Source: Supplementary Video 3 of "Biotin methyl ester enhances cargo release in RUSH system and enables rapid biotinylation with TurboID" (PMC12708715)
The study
The authors compare biotin with biotin methyl ester (BME), whose carboxyl group is masked, as reagents added to living cultured cells. One test is the RUSH system: a cargo tagged with streptavidin-binding peptide (SBP) is held in the endoplasmic reticulum (ER) by a streptavidin-KDEL hook, and biotin competes with SBP for streptavidin so that the cargo can be freed.

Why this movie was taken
To make the comparison in a second human cell line, HEK293T. Cells were transfected with the hook and the cargo SBP::EGFP::GPI (green) and with GalT::iRFP680 (magenta, a Golgi enzyme fusion). Left panel: 40 µM biotin; right panel: 40 µM BME; different fields of cells. Confocal time-lapse, 5-min intervals. The first frame is labelled "pre" (before addition); the printed clock ends at 120 min. The right panel is black in the last frame, with no image or clock; the files do not say why. Scale bars 20 µm.

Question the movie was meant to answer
After each compound is added, does the location of the green cargo change, when, and how similar is the timing between cells and between the two panels?

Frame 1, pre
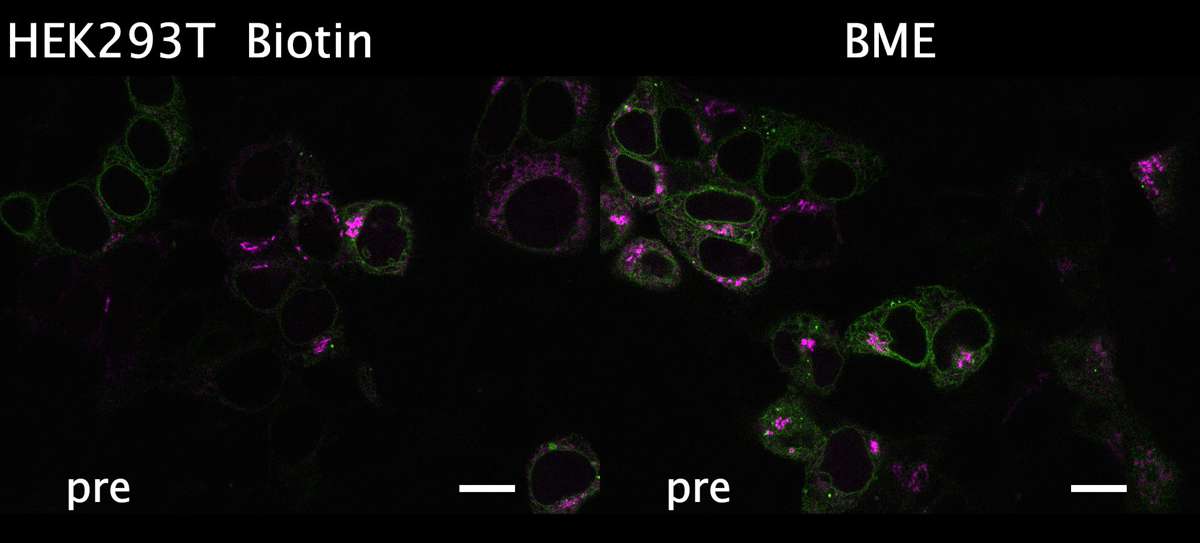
These HEK293T cells are holding a secretory cargo in the ER, ready for synchronized release. SBP::EGFP::GPI is a lumenal protein that should receive a lipid anchor in the ER, and the streptavidin-KDEL hook grips its SBP tag there. Biotin binds streptavidin far more tightly than SBP does, so once it reaches the ER lumen it should displace the cargo. From other work, freed GPI-anchored proteins leave in COPII carriers (PMC6678536), cross the Golgi and reach the plasma membrane. The compound must first cross both the plasma and ER membranes. Biotin's carboxylate is charged at physiological pH and a multivitamin transporter carries it, but HEK293 cells lacking that transporter still took up biotin, and also BME, over 24 h at tens of micromolar (PMC12536985). Biotin entry at 40 µM may therefore combine transport with slow diffusion, whereas the uncharged BME could probably diffuse in faster; the experiment tests whether this changes the timing of release.

Before addition, retention is working in both fields: the cargo outlines nuclear envelopes and fills a fine cytoplasmic network continuous with them, the pattern of ER. GalT::iRFP680 marks compact juxtanuclear Golgi elements, where cargo is not enriched. A few cells also hold small cargo puncta, possibly aggregates, exit sites or slight leak. Expression varies widely, as expected after transfection, and one large cell in the biotin field has dispersed GalT, so each cell needs judging against its own starting state.

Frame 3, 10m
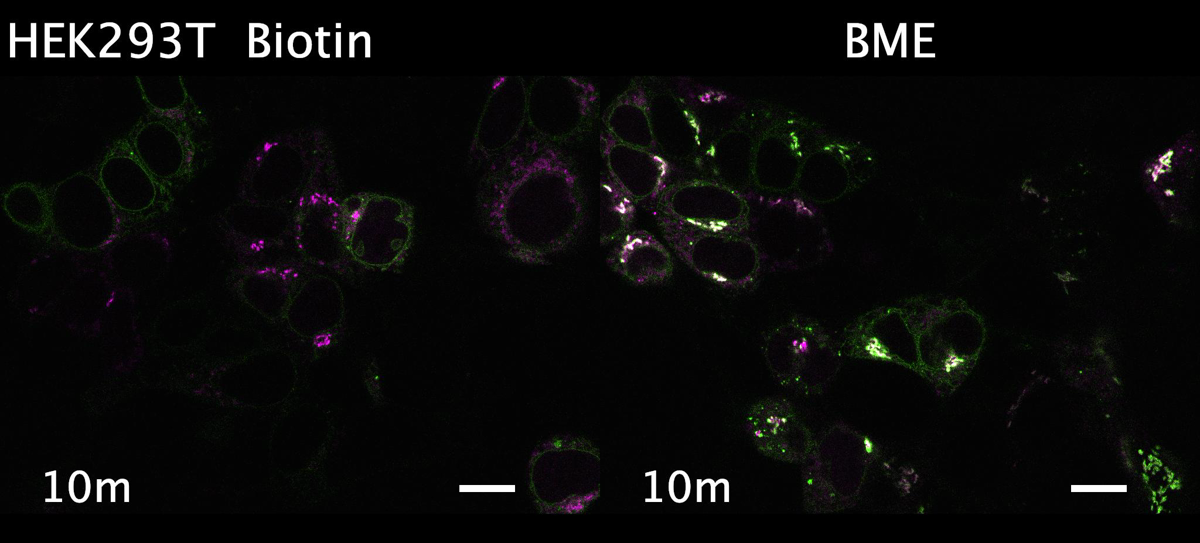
In the BME field the hook has already let go, and the cargo is moving from ER to Golgi almost in step across the cells. By 5 min SBP::EGFP::GPI had concentrated on GalT-marked Golgi elements in most expressing cells, with puncta nearby that are probably ER exit sites or ER-to-Golgi carriers. Cells with little GalT show similar cargo clusters beside their nuclei. From 5 to 10 min the pattern changes less, so the main shift came first. Nuclear envelopes and ER network have dimmed but are not empty, notably in the bright pair, so export is incomplete. One cell has less cargo on its Golgi than at 5 min, through onward transport or a focus shift.

Biotin-treated cells still hold cargo in nuclear envelopes and ER, with no clear Golgi accumulation. This fits slower entry of biotin. BME may displace SBP directly or after esterases convert it to biotin; the movie cannot distinguish these.

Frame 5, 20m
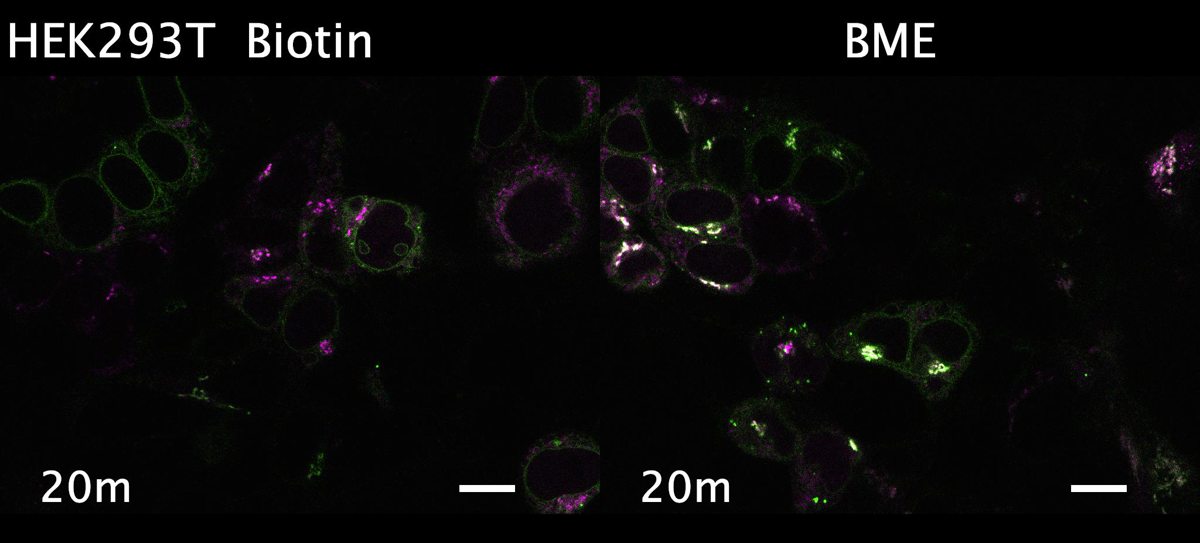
Biotin is now beginning to open the hook, but only in a few cells. In the lower biotin field, weakly expressing cells that showed faint nuclear envelopes at 10 min have cargo in scattered puncta and clusters by 15 min, and these are more compact or elongated by 20 min, as expected for ER exit followed by Golgi arrival. One GalT-marked Golgi among the central cells also looks slightly cargo-enriched. The brighter cells still hold cargo in nuclear envelopes and ER. Cells with less hook probably have fewer streptavidin sites for slowly entering biotin to fill, though uptake could also differ.

BME-treated cells are past the arrival wave. Cargo falls relative to GalT in the Golgi of the cell at the far edge, and clusters fade in several others, suggesting that export now exceeds arrival there; focus or bleaching may contribute. The bright pair keeps strong Golgi cargo and residual ER signal. No clear plasma-membrane outline has appeared, perhaps because cargo spread over the surface is too dilute to see.

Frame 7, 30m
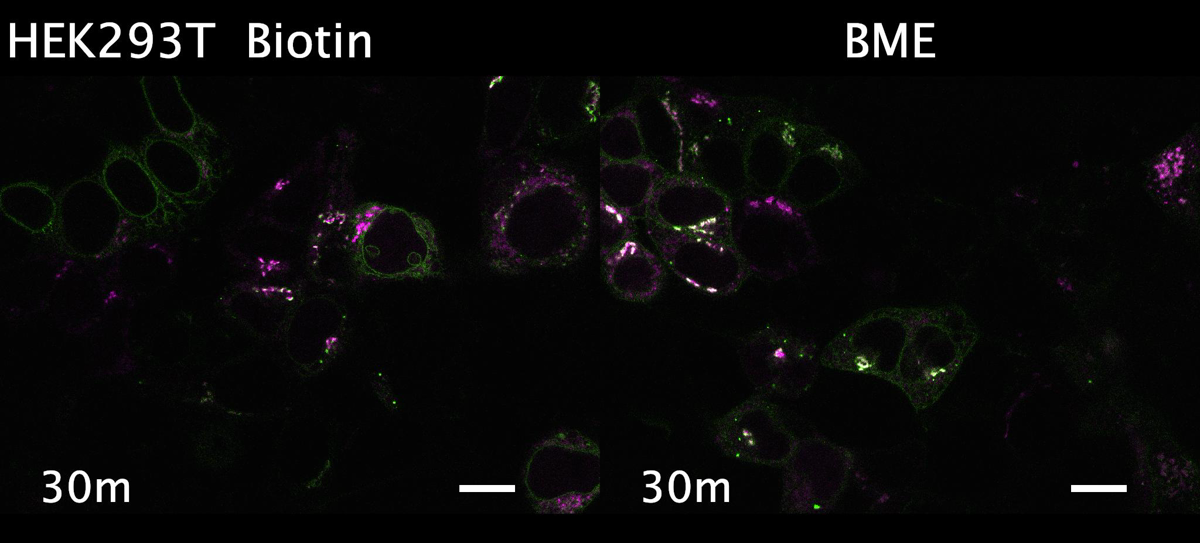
Biotin is now releasing cargo in a second, larger group of cells, and within most of them the switch is abrupt. At 25 min most of these central and upper cells showed little Golgi accumulation, apart from two weak central expressers that were already partly loaded. By 30 min SBP::EGFP::GPI overlaps GalT in several of them, nuclear envelopes have dimmed, and the large cell with dispersed GalT has cargo puncta among its scattered elements. Slow entry could produce this sharp, staggered timing if biotin must fill much of each cell's streptavidin before SBP is displaced. The bright central cell and the upper cluster still retain cargo in the ER, while clusters in the earliest responders are already fading.

BME-treated cells are emptying their Golgi at different speeds. In the bright pair, Golgi cargo falls by roughly a third between 20 and 30 min or more, and a faint line now follows the cells' outer edge, possibly the first plasma-membrane delivery. The far-edge cell's Golgi is now almost entirely GalT, so cargo loss there outpaces any loss of the marker. Several cells of the large group still hold most of their peak Golgi cargo, and their nuclear envelopes, which dimmed in the first 15 min, have since changed little. Release by BME is thus fast to start but not complete in every cell; residual hooked cargo or newly made cargo could remain in the ER.

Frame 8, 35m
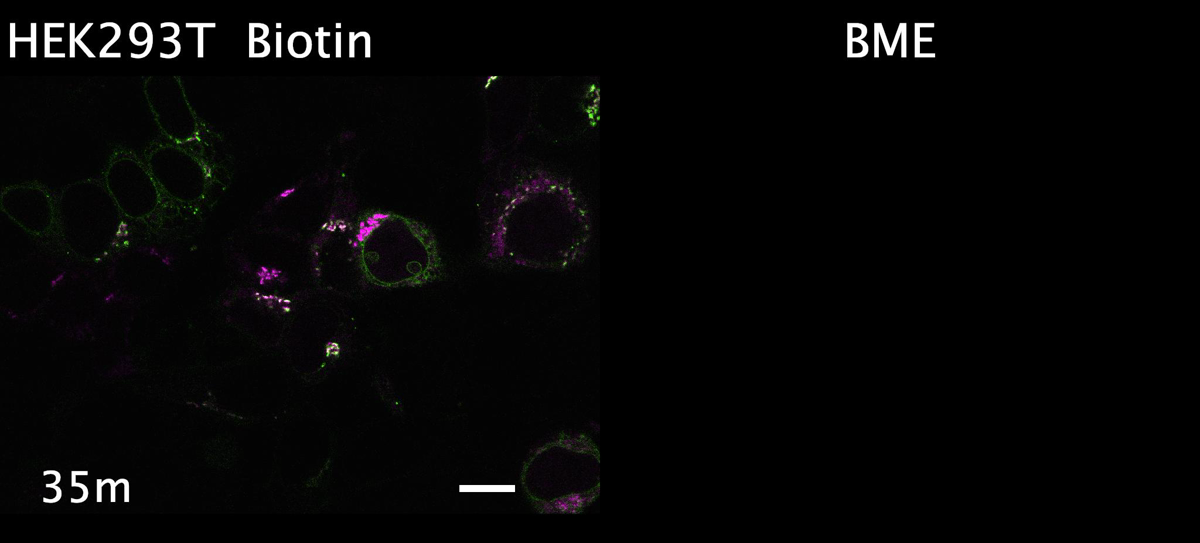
Biotin has now reached the releasing threshold in the upper cluster, one of the last strong holdouts. Between 30 and 35 min, SBP::EGFP::GPI in these neighbouring cells leaves a fairly smooth ER and gathers into puncta and juxtanuclear clusters, some overlapping GalT. The nuclear envelope has dimmed by about a third in one of them but hardly yet in its neighbour, so export has begun together without yet draining the ER. They probably sit at the ER exit and early Golgi arrival stage that BME-treated cells had reached by 5 min. A lower central cell, whose Golgi had only begun to collect cargo at 30 min, has now loaded it fully, and the large cell with dispersed GalT carries more cargo in the puncta among its scattered elements.

The bright central cell still lags: cargo outlines its nuclear envelope, including rings inside the nucleus that are probably envelope infoldings, and its GalT-rich Golgi remains cargo-poor. Neighbours sharing the same medium therefore differ, consistent with variable hook load or uptake.

The BME panel contains no image at 35 min, so nothing can be said about those cells beyond 30 min from this frame.

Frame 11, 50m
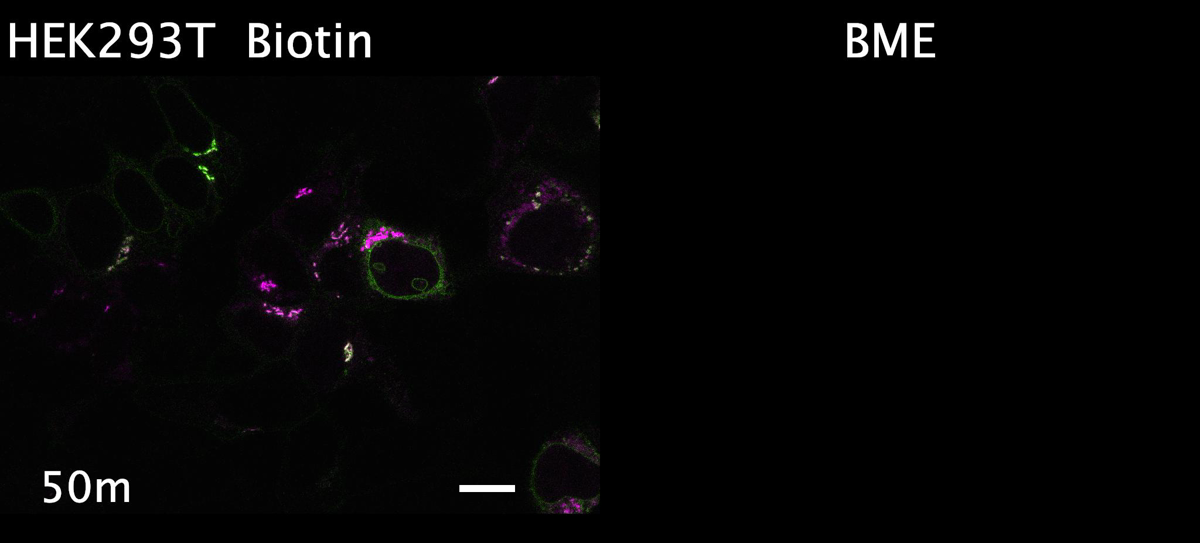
The early responders to biotin are now emptying their Golgi while the upper cluster fills its own, so each cell runs the same sequence on its own schedule. In the upper cluster, the scattered SBP::EGFP::GPI puncta of 35 min give way by 40 min to bright juxtanuclear ribbons, which persist to 50 min as nuclear envelopes dim; carriers have probably merged their cargo into Golgi stacks. The weak expressers that responded first now show faint outlines along their edges and contacts from about 40 min, so their cargo is probably reaching the plasma membrane some 25–35 min after it left the ER. In central cells loaded by 30 min, cargo fades until mostly GalT remains. The lower central cell's Golgi stays full to 45 min, then starts to decline. The large cell with dispersed GalT gathers most cargo in its puncta at about 40 min and is only beginning to lose it, suggesting its scattered Golgi still exports.

This loading-to-emptying time of roughly 20 minutes resembles that of the faster BME-treated cells, so biotin probably delays unhooking rather than later traffic.

The bright central cell still retains cargo in its nuclear envelope and ER, with no clear Golgi loading, as does the cell at the lower edge. Spare streptavidin, poor uptake or export-incompetent cargo could explain this. The BME panel remains blank.

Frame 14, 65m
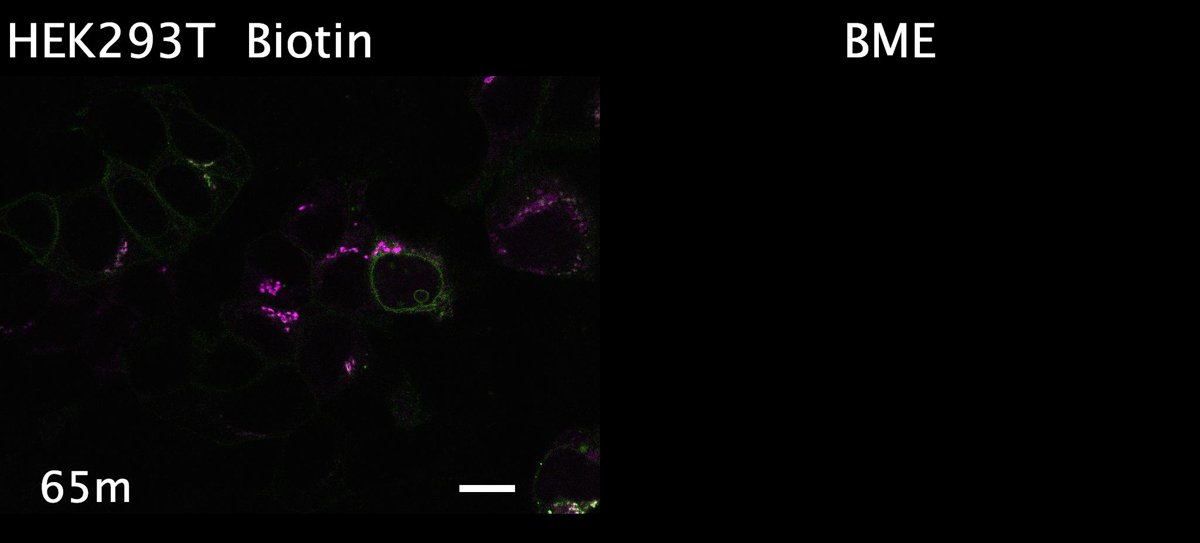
Biotin-treated cells of the upper cluster are now delivering cargo to their surface, while one of the two remaining holdouts finally begins release. In the upper cluster, SBP::EGFP::GPI in the Golgi ribbons falls to about half from 50 to 65 min as faint lines sharpen along the cells' outer edges and contacts, the clearest sign so far of plasma-membrane delivery; fainter outlines also join up around the central cells and the weak first responders. The lower central cell's Golgi shifts progressively from cargo-rich to mostly GalT, with a separate cargo punctum nearby that is possibly a post-Golgi carrier. The large cell with dispersed GalT loses most of the cargo in its scattered puncta.

The lower-edge cell gathers cargo into puncta and, by 60–65 min, onto its GalT-marked Golgi, while its nuclear envelope dims. Its cargo was therefore export-competent, which favours spare streptavidin or slow uptake as the cause of its delay.

The bright central cell still holds cargo in its nuclear envelope and ER; a few peripheral puncta and slight signal around its Golgi at 65 min could be early export, but are not yet convincing. Biotin release thus spans at least 45 min between cells. The BME panel remains blank.

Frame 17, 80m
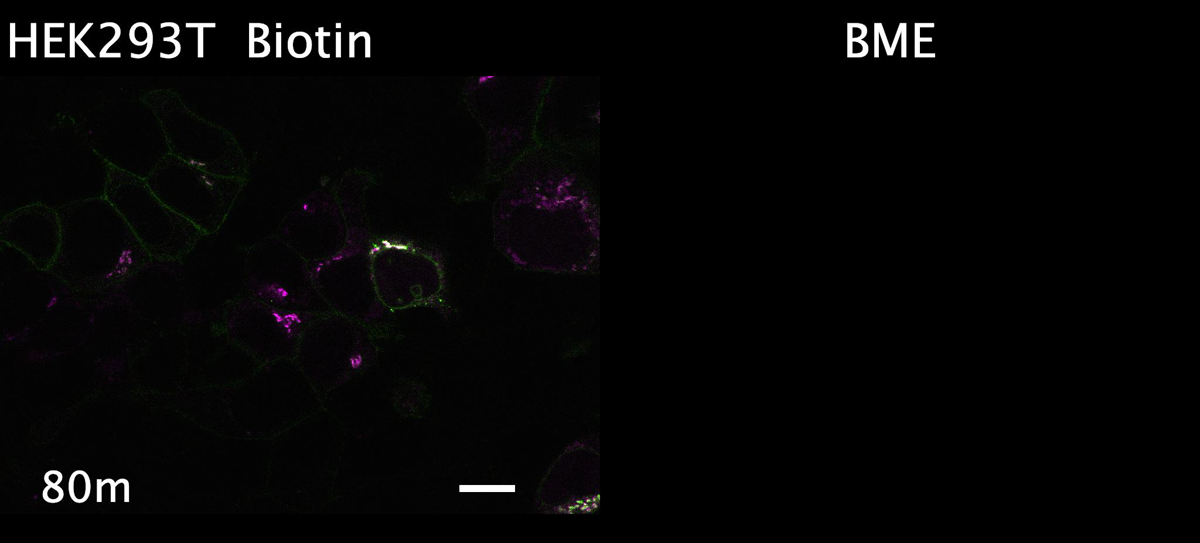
The last strong holdout to biotin, the bright central cell, has now let go, and it does so abruptly. Its SBP::EGFP::GPI stays in the nuclear envelope and ER through 70 min, shows only slight overlap with GalT at 75 min, then fills the Golgi ribbon by 80 min as the envelope dims and peripheral puncta, probably exit sites or carriers, appear. Its cargo was therefore export-competent, and spare streptavidin or slow biotin uptake better explains the long wait. Onset of release now spans about 60 min between biotin-treated cells, yet the ER-to-Golgi step remains fast even in the latest.

The upper cluster has largely moved its cargo to the surface: Golgi signal shrinks while outer edges and cell contacts sharpen. The lower-edge cell still holds cargo in its Golgi. The punctum beside the lower central cell's Golgi is seen there until 75 min, making a single short-lived post-Golgi carrier less likely. The BME panel remains blank.

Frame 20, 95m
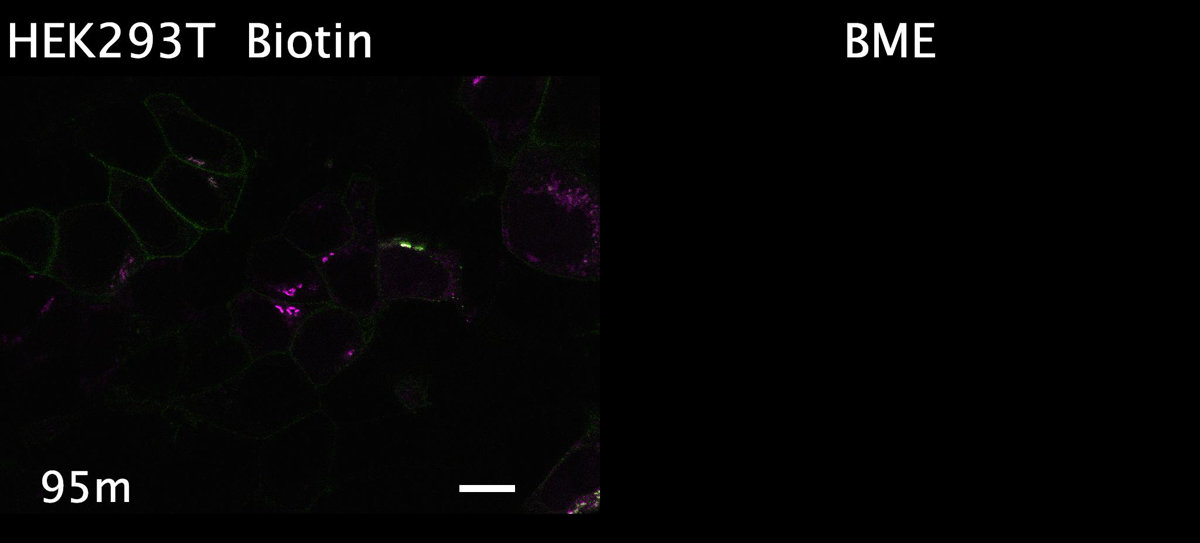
The last holdout, the bright central cell, has emptied its ER into its Golgi. SBP::EGFP::GPI leaves its nuclear envelope and the rings inside the nucleus steeply: both have lost about half their signal between 80 and 85 min and are nearly gone by 90 min, while cargo keeps filling the GalT-marked ribbon until about 90 min. GalT in the ribbon stays steady over that time, so this is a real transfer. The joint loss supports the rings being envelope infoldings continuous with the ER. By 95 min cargo persists only in short ribbon segments, with small puncta near the cell edge that could be carriers. GalT in the same ribbon also drops by about half at this step, and a neighbour's GalT-marked Golgi has shrunk, so much of the ribbon has probably left the focal plane and export from it cannot be judged yet. Even so, ER emptying and Golgi filling took about 15 min, close to the upper cluster's pace, again placing the delay at unhooking.

Elsewhere, secreted cargo is staying at the surface: the upper cluster keeps sharp outlines and contacts, and fainter outlines are now clearer around central cells whose Golgi are mostly GalT. The lower-edge cell's Golgi cargo is declining but not gone. The BME panel remains blank.

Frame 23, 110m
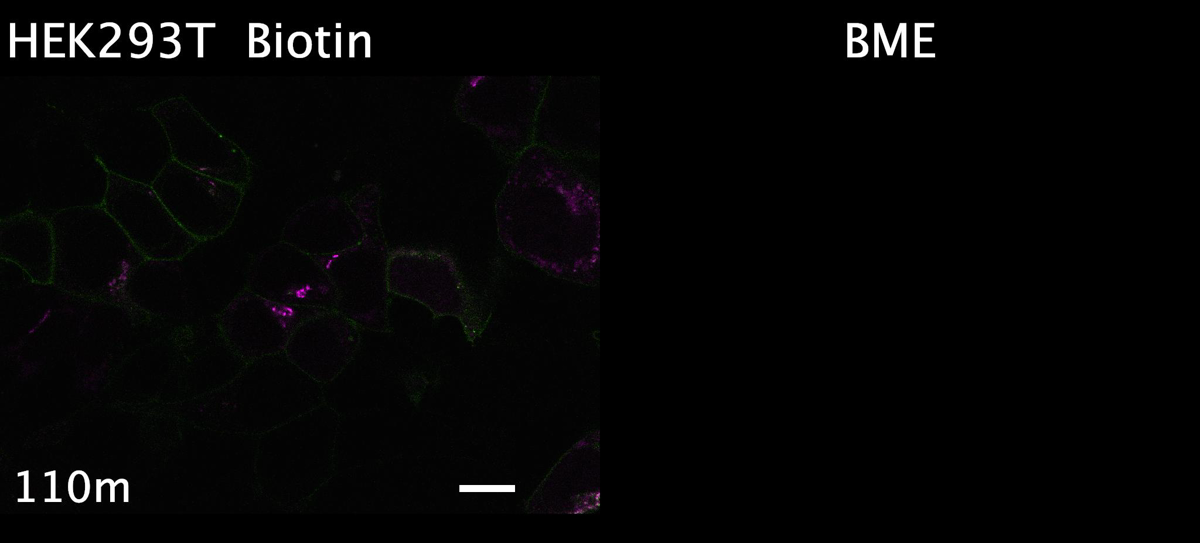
The last cell to respond to biotin, the bright central cell, is now delivering its cargo to the cell surface. SBP::EGFP::GPI persists in short Golgi ribbon segments to 100 min and is gone from them by 105 min; by 110 min cargo lines the cell's edge and a tapering process at its side. The GalT ribbon disappears from view at the same step, so the Golgi probably also left the focal plane, and the abrupt loss cannot be read as an export rate. The new surface outline is the stronger evidence that cargo has moved on, roughly 30 minutes after its Golgi filled.

In the lower-edge cell, Golgi cargo falls relative to GalT, although some remains. The upper cluster changes little: its outlines and contacts persist, as expected for a GPI-anchored protein retained at the plasma membrane. Small puncta appear briefly near some cell edges and could be carriers or endosomes. Nearly all visible biotin-treated cells have thus reached the late stage. The BME panel remains blank.

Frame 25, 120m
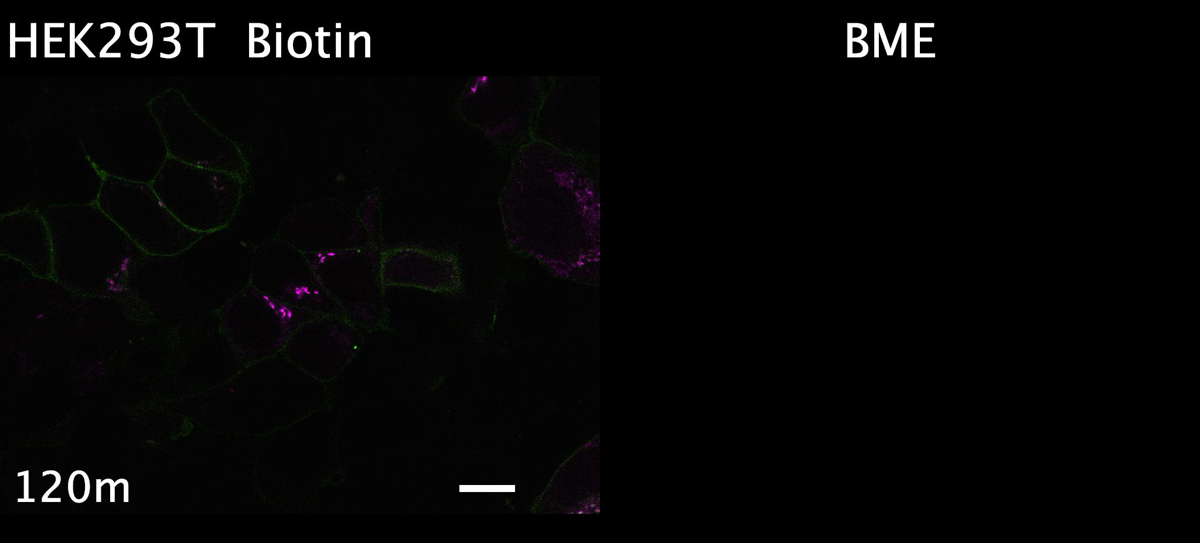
The biotin-treated cells have reached a near-steady end state, with freed SBP::EGFP::GPI mostly at the plasma membrane and no sign of it returning to the ER. Cargo outlines persist in the upper cluster and faintly around the central cells and the large cell with dispersed GalT, whose Golgi elements are now almost entirely GalT. The lower-edge cell keeps an edge outline and only a little cargo on its Golgi, part of which lies outside the field, so its export is well advanced.

The last responder, the bright central cell, keeps cargo along its whole border, which no longer brightens after 115 min. Its tapering process fades but is still traceable at 115 min, leaving only a trace of its tip at 120 min, and its body looks shorter. It may have retracted or moved relative to the focal plane; neither indicates a new trafficking step.

Across these fields, BME released cargo within 5 min in most cells, whereas biotin release began between about 15 and 80 min, cell by cell. Later traffic looked broadly similar, but several BME-treated cells still held ER and Golgi cargo at 30 min and their surface phase is unseen after that.

